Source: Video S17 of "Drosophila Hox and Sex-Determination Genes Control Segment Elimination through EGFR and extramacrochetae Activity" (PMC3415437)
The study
The authors film the abdomen of living Drosophila pupae to ask how Hox and sex-determination genes shape the seventh abdominal segment (A7), which adult females have and adult males lack. Adult abdominal epidermis comes from histoblasts (small, diploid cells), which replace larval epidermal cells (large, polytenic).

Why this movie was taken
It tests the male form of Doublesex (DsxM) when the Hox gene Abd-B is reduced. Male pupa, UAS-DsxM/+; emc-GFP MD761-Gal4/Abd-B[M1]. MD761-Gal4 drives DsxM in A7 and some more posterior cells, and the insertion itself also lowers Abd-B there. Green is emc-GFP, an enhancer trap reporting expression of extramacrochetae (emc). Single panel, confocal maximum projections, posterior at the top by the paper's convention. 87 frames, one every 10 min; the printed clock runs from 0 to 14 h 20 min. Pupal age at the start and scale are not given; no structures are labelled.

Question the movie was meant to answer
In this genotype, what is the emc-GFP signal in A7 compared with neighbouring segments, and how do the cells there behave over time?

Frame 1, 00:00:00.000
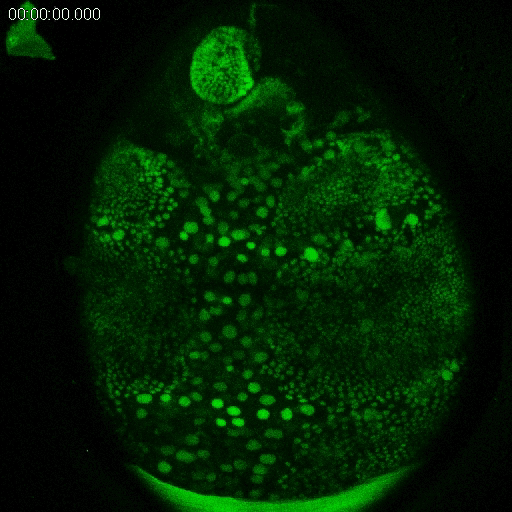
The pupal abdominal epidermis is partway through replacing its larval cells with adult ones. Histoblasts normally proliferate and spread from lateral nests toward the dorsal midline, while larval epidermal cells (LECs) in their path are extruded and die. Here crowded small nuclei, the histoblasts, cover both flanks, while large polytenic LEC nuclei still hold a strip along the dorsal midline, so the left and right sheets have not fused.

Transverse rows of strongly emc-GFP-positive LECs probably mark segment borders. On that reading, the nests beyond the posterior row are A7, the broad territory between the rows is A6, and A5 lies anterior. The bright, densely nucleated structure at the posterior tip is probably developing terminalia.

In normal males, Abd-B and DsxM together cause A7 to be eliminated during pupal life. This male receives extra DsxM but has reduced Abd-B, testing whether DsxM can act without full Hox input. Emc, an HLH protein that blocks bHLH factors, serves as a readout.

At this starting point the presumed A7 histoblasts look somewhat brighter than central A6, especially at nest edges, but A6 edges are also bright and the body curves, so a segment-specific difference is not yet secure. A7 is present; its fate is open.

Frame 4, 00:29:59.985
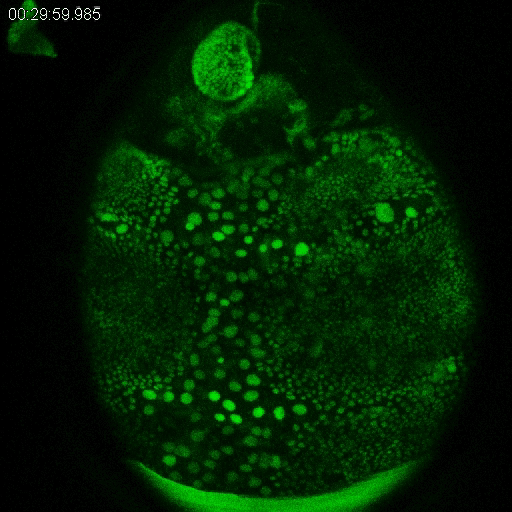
Histoblast sheets on both flanks keep closing in on the dorsal midline, and the larval cells between them are being gathered into a narrower strip. The bright LECs that end each transverse row move steadily inward, shortening both rows by roughly a tenth in 30 minutes. The strongly emc-GFP-positive LECs in these rows all remain traceable, so the narrowing here comes from displacement and crowding rather than visible loss. Several LEC nuclei along the A6 histoblast front come so close that they overlap in projection, as expected if the advancing sheet packs larval cells together ahead of it. In other work, LECs ahead of this front constrict apically before being extruded and engulfed, but no clear extrusion is seen here yet.

The presumed A7 nests advance only slightly toward the midline, and the left one becomes about 5% shorter from front to back. Their emc-GFP remains somewhat above central A6, without a detectable rise. A7 shows no sign of elimination, but at this pre-fusion stage that does not yet tell us whether DsxM can act with reduced Abd-B.

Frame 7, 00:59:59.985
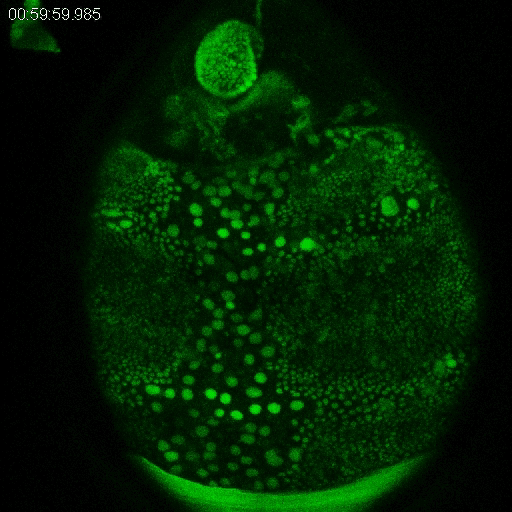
Histoblast replacement continues slowly, with the larval strip still intact and the dorsal sheets unfused. The anterior border row shortens by only about 5% as its outer LECs shift inward, and all ten of its bright nuclei persist. The presumed A6/A7 row hardly shortens. One bright LEC at its end stays in place with histoblasts pressing around it, so the epithelium is probably closing past some larval cells rather than pushing a straight front. The LECs that overlapped at the A6 front separate again as round nuclei, so they were neighbours sliding past each other and not cells being lost. I cannot identify a definite extrusion.

Both presumed A7 nests keep their dense histoblasts, with no convincing advance toward the midline and no clear rise in emc-GFP relative to central A6. The left nest shortens by another 5% or so along the body axis, as its posterior edge and the A6/A7 border draw slightly together. That is too little to call A7 loss, and with larval cells still holding the midline it says little yet about whether DsxM can act when Abd-B is low.

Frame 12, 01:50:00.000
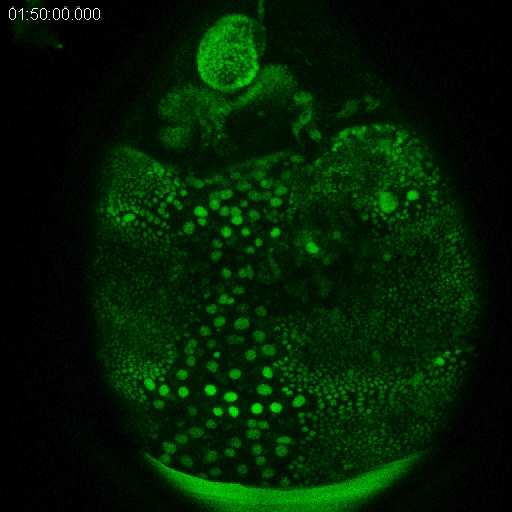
The first candidate larval cell death appears at the presumed A6/A7 border. The stranded LEC at the end of the bright row, already surrounded by histoblasts, keeps its place while its nucleus becomes smaller and ragged; by the end it sits in a faint halo. This fits extrusion, probably with nuclear condensation, but the adjoining posterior A6 epithelium also progressively loses its crisp histoblast nuclei, exposing larger, diffuse bodies. That patch may have moved out of the imaged depth, so sinking tissue could partly explain the change; I would not call it histoblast loss.

Closure elsewhere has nearly stalled: the anterior row no longer shortens, its bright LECs persist, and LECs still hold the midline. Behind the posterior row, presumed A7 LECs are more crowded near the terminalia, suggesting slight tissue compression or bending there. The left A7 nest stays populated but shortens by about a tenth, because the A6/A7 border moves back while the posterior edge moves forward. This could be early contraction or tilt of the tissue. The right nest keeps its extent, and neither shows a convincing emc-GFP rise, since the widening gap to central A6 comes from A6 dimming.

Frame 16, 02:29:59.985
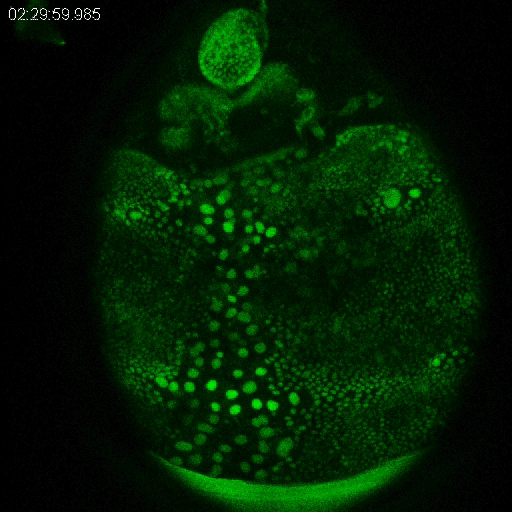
The stranded LEC at the presumed A6/A7 border is now lost as a recognizable cell. Its compact, bright nucleus gives way to a dim, diffuse patch within the first 10 minutes and never returns, which strengthens the reading of extrusion and death. Only blurred, shifting bodies remain in adjoining posterior A6. They could be debris, hemocytes clearing it, or other cells beneath the epithelium; emc-GFP alone cannot identify them.

Closure has picked up again after the stall. The anterior border row shortens by roughly a tenth as its outer LECs move inward, with its bright nuclei still traceable, and the LEC strip in A6 narrows. The rest of the posterior row shortens by about as much, with both ends moving inward nearly equally, so presumed A7 larval cells become more crowded, with some on the right now indistinct.

Both A7 histoblast nests persist, although the left one loses about another 5% of its front-to-back extent. Their emc-GFP remains patchy, brightest at the edges, without a secure rise over A6, and there is still no extrusion of histoblasts to be seen.

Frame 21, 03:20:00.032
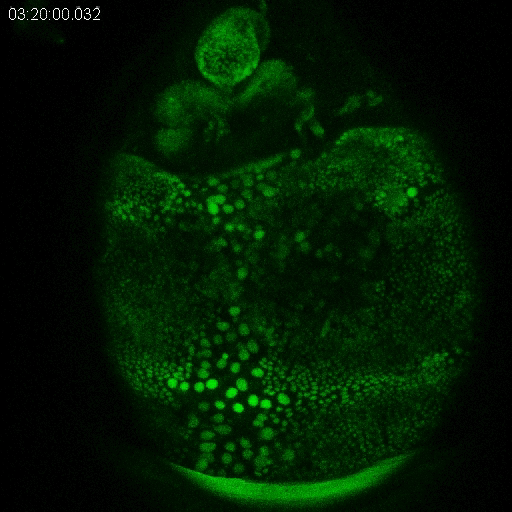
Replacement in A6 shifts from gathering larval cells to removing them. In mid-A6 the midline strip, two or three LECs wide at the start, thins to a broken single file, with the clearest drop around 02:50 to 03:00. Some LECs may have shifted toward the borders, but the number lost, from about eleven to about five, suggests extrusion. The A6 sheets are therefore close to meeting at mid-segment, although the dim tissue there hides the histoblast edges. The anterior row shortens by about 15% but keeps its bright LECs, so border larval cells outlast those mid-segment.

Isolated larval cells among the flank histoblasts also go. A bright one at the lateral A5/A6 border disappears first, then one in the left presumed A7 nest after turning ring-like. The large round body in the right nest breaks into a diffuse patch within the last 10 minutes, while its neighbour persists. These probably are LEC deaths.

A7 LECs crowd further at the midline, with no secure emc-GFP rise in the nests. Losing larval cells is normal replacement, not A7 elimination. The left nest, however, shortens by nearly another tenth while the right does not, which may be one-sided contraction or tilt.

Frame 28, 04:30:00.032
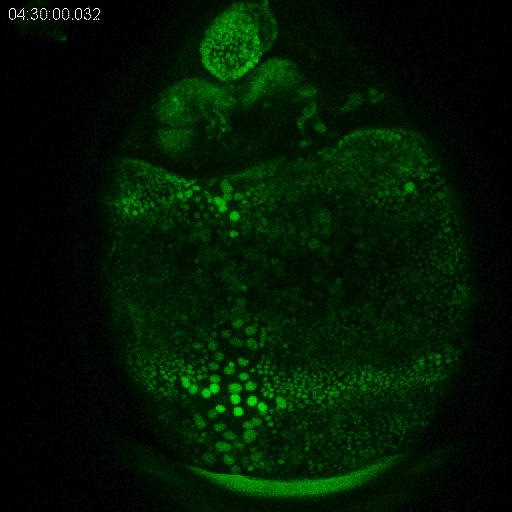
The histoblasts are now displacing the last midline larval cells from mid-A6 and much of presumed A7. In A6 the LECs first straighten into a clear single file, which holds until about 04:00, probably because the sheets pinch them from both sides. The file then goes within about 30 minutes, starting at its posterior end and working forward, each nucleus dimming in place within 10 to 20 minutes. Extrusion into the body fits best, although this region lies deep, so some dimming may be optical.

The crowded LECs between the A7 nests fall to a handful, as does the bright A6/A7 row. Small nuclei now flank the remnant, so the sheets there are probably close to meeting. The A5/A6 row shortens by another 10 to 15% but keeps most of its bright cells, so closure lags anteriorly.

The diffuse patch in the right A7 nest clears, consistent with debris removal. Both nests persist. The right one dims by about a fifth, roughly in step with A6, so this is mostly a general fade and not an A7-specific loss of emc. The left nest keeps a bright edge but shortens by about 15%, as A6 histoblasts extend back behind the retreating border. No histoblast is seen leaving the sheet, so tissue contraction and tilt both remain possible.

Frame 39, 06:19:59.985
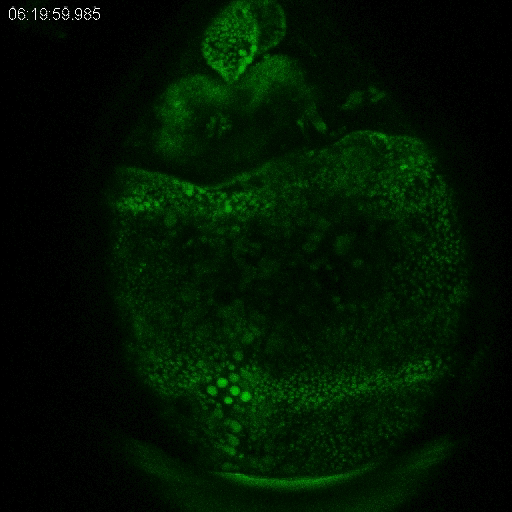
Histoblasts have now almost completed epidermal replacement at the presumed A6/A7 border, while A5/A6 lags behind. The last bright A6/A7 LECs go one by one, with only a small remnant by 06:20, and small nuclei form a nearly continuous band across the midline, so the two sheets have probably met here. The large round cell left in the right A7 nest also fades, by about 05:10.

At A5/A6, LECs go first from the A6 side, most clearly around 05:20 to 05:40, and from the row's outer ends, leaving a compact cluster of about six with a few dimmer cells in A5. The last LECs stay bright, so extrusion and clearance, rather than a general fall in emc-GFP, best explain the losses.

Histoblasts at both borders form brighter bands, so the bright A7 edges noted earlier may partly be a border pattern rather than A7-specific emc. A7 persists, but not evenly: its left flank loses about a fifth of its front-to-back extent and is now less than half its starting length, and its midline part is shorter too, while the right flank is little changed. Losing LECs can explain the midline, but on the left it is the histoblast territory itself that contracts or tilts out of view.

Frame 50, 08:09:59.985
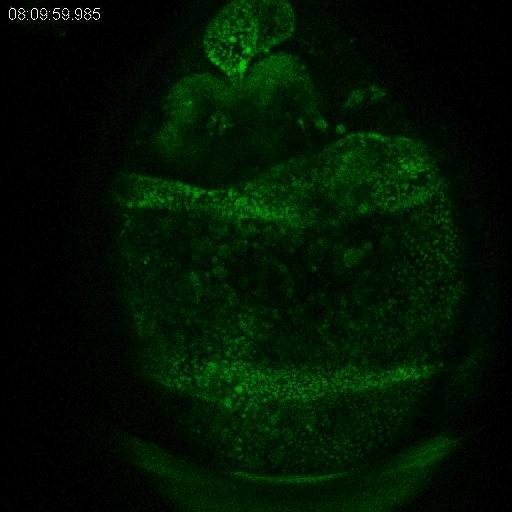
Histoblasts complete replacement at the A5/A6 border, the last bright larval foothold. The cluster of about six LECs holds together until around 07:00, then is pulled in and eliminated: roughly four crowded cells remain at 07:20, two at 07:30, and one small remnant by 08:10. Small nuclei close in around each gap, so the left and right sheets now form a continuous band there. Rapid loss after slow crowding fits sequential extrusion. Rounded bodies that persist or shift within dim A6 could be hemocytes carrying larval debris, but this marker cannot identify them.

In presumed A7, emc-GFP-positive histoblasts now make a denser, brighter band with a sharper front against dim A6, strongest near the midline and far out on the right flank. The right A7 interior brightens by about 15% while A6 beside it does not, which modestly favours higher emc in A7. Single nuclei stand out no more than before, though, so closer packing may account for most of it. The left A7 loses another fifth to a quarter of its front-to-back extent and is becoming a strip, while its posterior edge and A6 front keep converging. I see no histoblasts being extruded, but this is real one-sided shortening in view, by contraction, loss out of sight, or tucking under.

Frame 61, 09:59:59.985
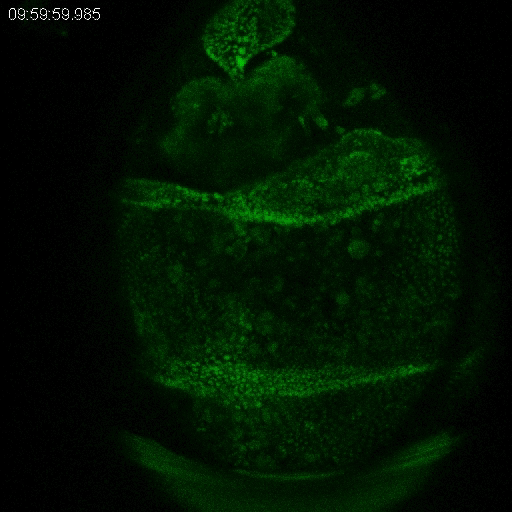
The histoblast epithelium, now nearly free of larval cells, is organizing its segment borders. At presumed A6/A7, the broad emc-GFP-positive band tightens into a narrow line that is already strong near the midline and on the far right flank; the weaker stretch between them fills in, making it continuous on the right by 10:00. Cells there are probably aligning and packing, or the sheet is starting to fold into an intersegmental groove. Stronger emc expression could contribute, but a fold stacks nuclei in projection and brightens them too. A5/A6 also gains a sharper edge while remaining a broader band, and its last larval remnants fade.

Right A7 stays broad, and its interior now gives about twice the signal of A6, even where A6 curves away at the flank to a similar degree. Individual nuclei exceed those of flank A6 by only about a quarter, so emc is probably raised modestly, with dense packing adding the rest. Left and midline A7 narrow a little more, with the left signal concentrated along two edges. This could be contraction or tucking under, but I see no wave of histoblast extrusion. Large round bodies persist and shift slightly within A6, probably hemocytes beneath the epithelium. A7 remains present.

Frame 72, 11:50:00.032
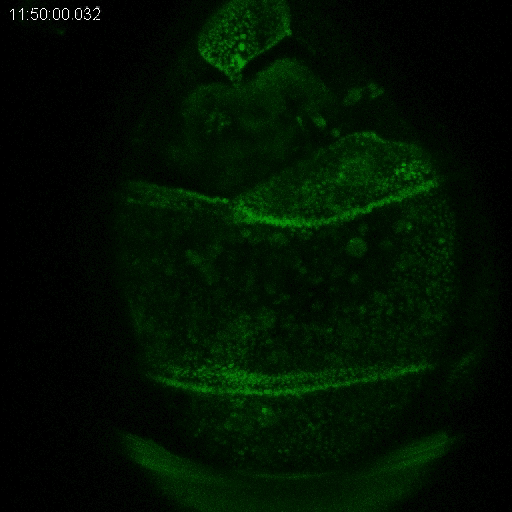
With larval cells gone, the adult epidermis is refining its segment borders. At A5/A6, the broad band of emc-GFP-positive histoblasts resolves from about 11:00 into two parts: a thin, continuous anterior line and, across a narrow dark gap, a band of nuclei behind it. The sheet is probably starting to fold there, with the line marking tightly packed or edge-on cells, although two bands of differing emc expression could look similar. The A6/A7 line also becomes thinner and smoother.

Right A7 keeps its width, its dense nuclei and a signal above central A6, so its histoblasts are not visibly being lost. Left A7 remains a narrow, dimmer strip that meets the right side at a step near the midline. Tilt or tucking under the terminalia could explain this asymmetry as well as one-sided contraction. A7 therefore persists so far, without the extrusion expected during elimination.

Within A6, one large round body stays put while another shifts and changes outline, which supports hemocytes beneath the epithelium.

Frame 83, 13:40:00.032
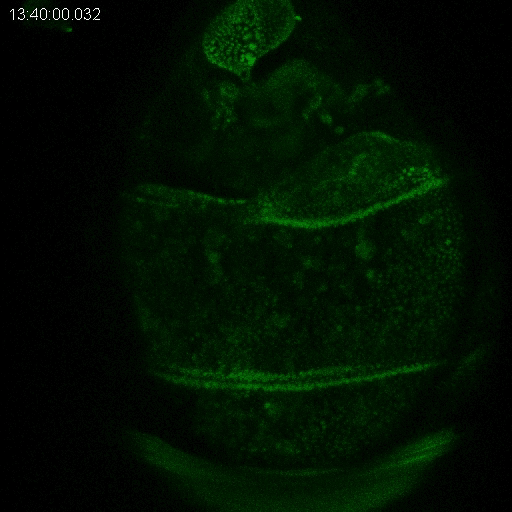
The adult epidermis continues sharpening its segment borders. At A5/A6, the band of emc-GFP-positive histoblasts behind the anterior line gradually narrows into a second, nearly parallel line, while the nuclei spread into posterior-adjacent A6 become less conspicuous. This fits cells packing along the two lips of a shallow fold, though emc could also be becoming restricted to border cells.

Right A7 keeps almost its full anteroposterior width, but its interior signal fades and fewer nuclei are distinct, leaving the border line and a lateral cluster brightest. Its contrast with A6 is therefore weaker than before. Falling emc expression or tissue moving out of focus could explain this; no extrusion wave is visible. Near the midline, the step between the narrow left strip and broad right side shifts slightly rightward, beyond whole-animal drift, suggesting local tucking or contraction. A7 still persists.

The round body in posterior A6 changes outline and briefly draws out a tail, strengthening the hemocyte interpretation.

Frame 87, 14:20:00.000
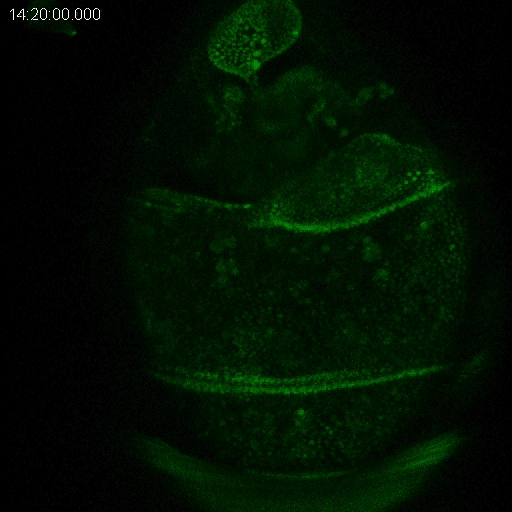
Over these last 40 minutes the epidermis is nearly steady. The paired emc-GFP lines at A5/A6 and the single A6/A7 line keep their spacing and shape, so border refinement has slowed or finished. Beneath the epidermis, cells are still active. A small bright body in A5 travels about six histoblast-nucleus widths relative to the border, while the tailed body in A6 keeps changing outline. Both behaviours suit hemocytes.

Right A7 keeps its full extent and shows no extrusion wave. Its interior still gives roughly 1.7 times the signal of the A6 flank and about twice that of deep central A6, but its single nuclei stand out only slightly more than those on the A6 flank, so much of the difference is packing and diffuse light. The rounded patch within it persists, perhaps a cell beneath the sheet. Left A7 remains a narrow strip, and the midline step barely moves.

A7 has therefore outlasted larval-cell replacement, at least on the right, with emc-GFP only modestly above A6. This is consistent with DsxM being insufficient to raise emc strongly or to eliminate A7 fully when Abd-B is low. The narrow left side, later elimination and the lack of a matched control here keep that provisional.

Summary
Adult abdominal epidermis forms as small diploid histoblasts spread from lateral nests and replace large larval epidermal cells (LECs). At 00:00 histoblasts covered the flanks, while LECs held the dorsal midline and strongly emc-GFP-positive LEC rows marked presumed segment borders. Until about 02:30 the LECs were mainly crowded inward, and one stranded border LEC was lost. Mid-A6 LECs thinned to single file by 03:20 and were gone by 04:30. Border LECs lasted longer, to about 06:20 at A6/A7 and 08:10 at A5/A6. Extrusion and clearance probably explain these losses, though neither was resolved directly. Histoblasts then formed a nearly continuous sheet. From 08:10 to 13:40 their border bands sharpened into lines, one at A6/A7 and two at A5/A6, probably through packing and folding. Throughout, presumed A7 shortened steadily on the left, to below half by 06:20 and about a fifth by the end, and it also shortened at the midline, while the right flank kept roughly 80 to 95% of its extent. Little changed after 13:40.

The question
The A7 interior on the right is only modestly brighter than A6: about 1.3 to 1.4 times at the start, about twice at 10:00, and 1.7 to 2 times at 14:20. The whole image roughly halves in brightness, so only such ratios are meaningful. Much of the ratio is packing and diffuse light: single A7 nuclei stand out only about 1.1 to 1.6 times as much as those on the A6 flank. In the paper's Video S14, a male with the same reporter and driver plus extra Egfr, A7 nuclei stand out three to four times as much as A6 nuclei. Thus the strong A7 emc-GFP seen there is absent here, although that male is not a matched control. A7 histoblasts cover the flanks and meet near the midline as LECs disappear, and right A7 persists for six hours after the last border LECs, with no visible extrusion wave. In the paper's wild-type male Video S3, A7 disappears and A6 reaches the genitalia. This suggests that DsxM cannot strongly raise emc or fully eliminate A7 when Abd-B is low, and in other work knocking down Abd-B in histoblasts likewise leaves males with a discrete A7 (PMC4207640). Partial loss on the left, inferred segment identities, later events and the absence of this genotype without DsxM limit that conclusion.

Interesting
1. Left A7 shortens by about four fifths, mostly before 10:00, while A6 beside it lengthens and right A7 loses little. The left half of the body also turns slightly out of view, but lengthening of A6 argues against tilt of the whole flank as the only cause. It could be partial, one-sided elimination, or tucking under the terminalia. Retained A7 in Video S14 also shortens, by about half on the left, so some shortening need not mean elimination. Confidence: high for the asymmetry, low for the cause. Test: membrane and caspase reporters, optical sections and adult cuticles from several animals.

2. Border LECs, rich in emc-GFP, outlast mid-A6 LECs. High emc might delay extrusion, or borders might simply be reached last. Confidence: high for the order, low for a role of emc. Test: emc knockdown or overexpression in LEC clones.

3. The terminalia unfold early but then keep their orientation, whereas those in Videos S3 and S14 rotate. Low Abd-B in posterior cells might block rotation, since histoblast Abd-B knockdown also gives defective genitalia (PMC4207640), or rotation might fall outside this window. Confidence: moderate for the absence, low for the cause. Test: the same genotype with Abd-B restored, staged by age. The double A5/A6 line and single A6/A7 line look less informative, because Video S14 shows a strong A5/A6 line with a fainter row behind it and one A6/A7 band.

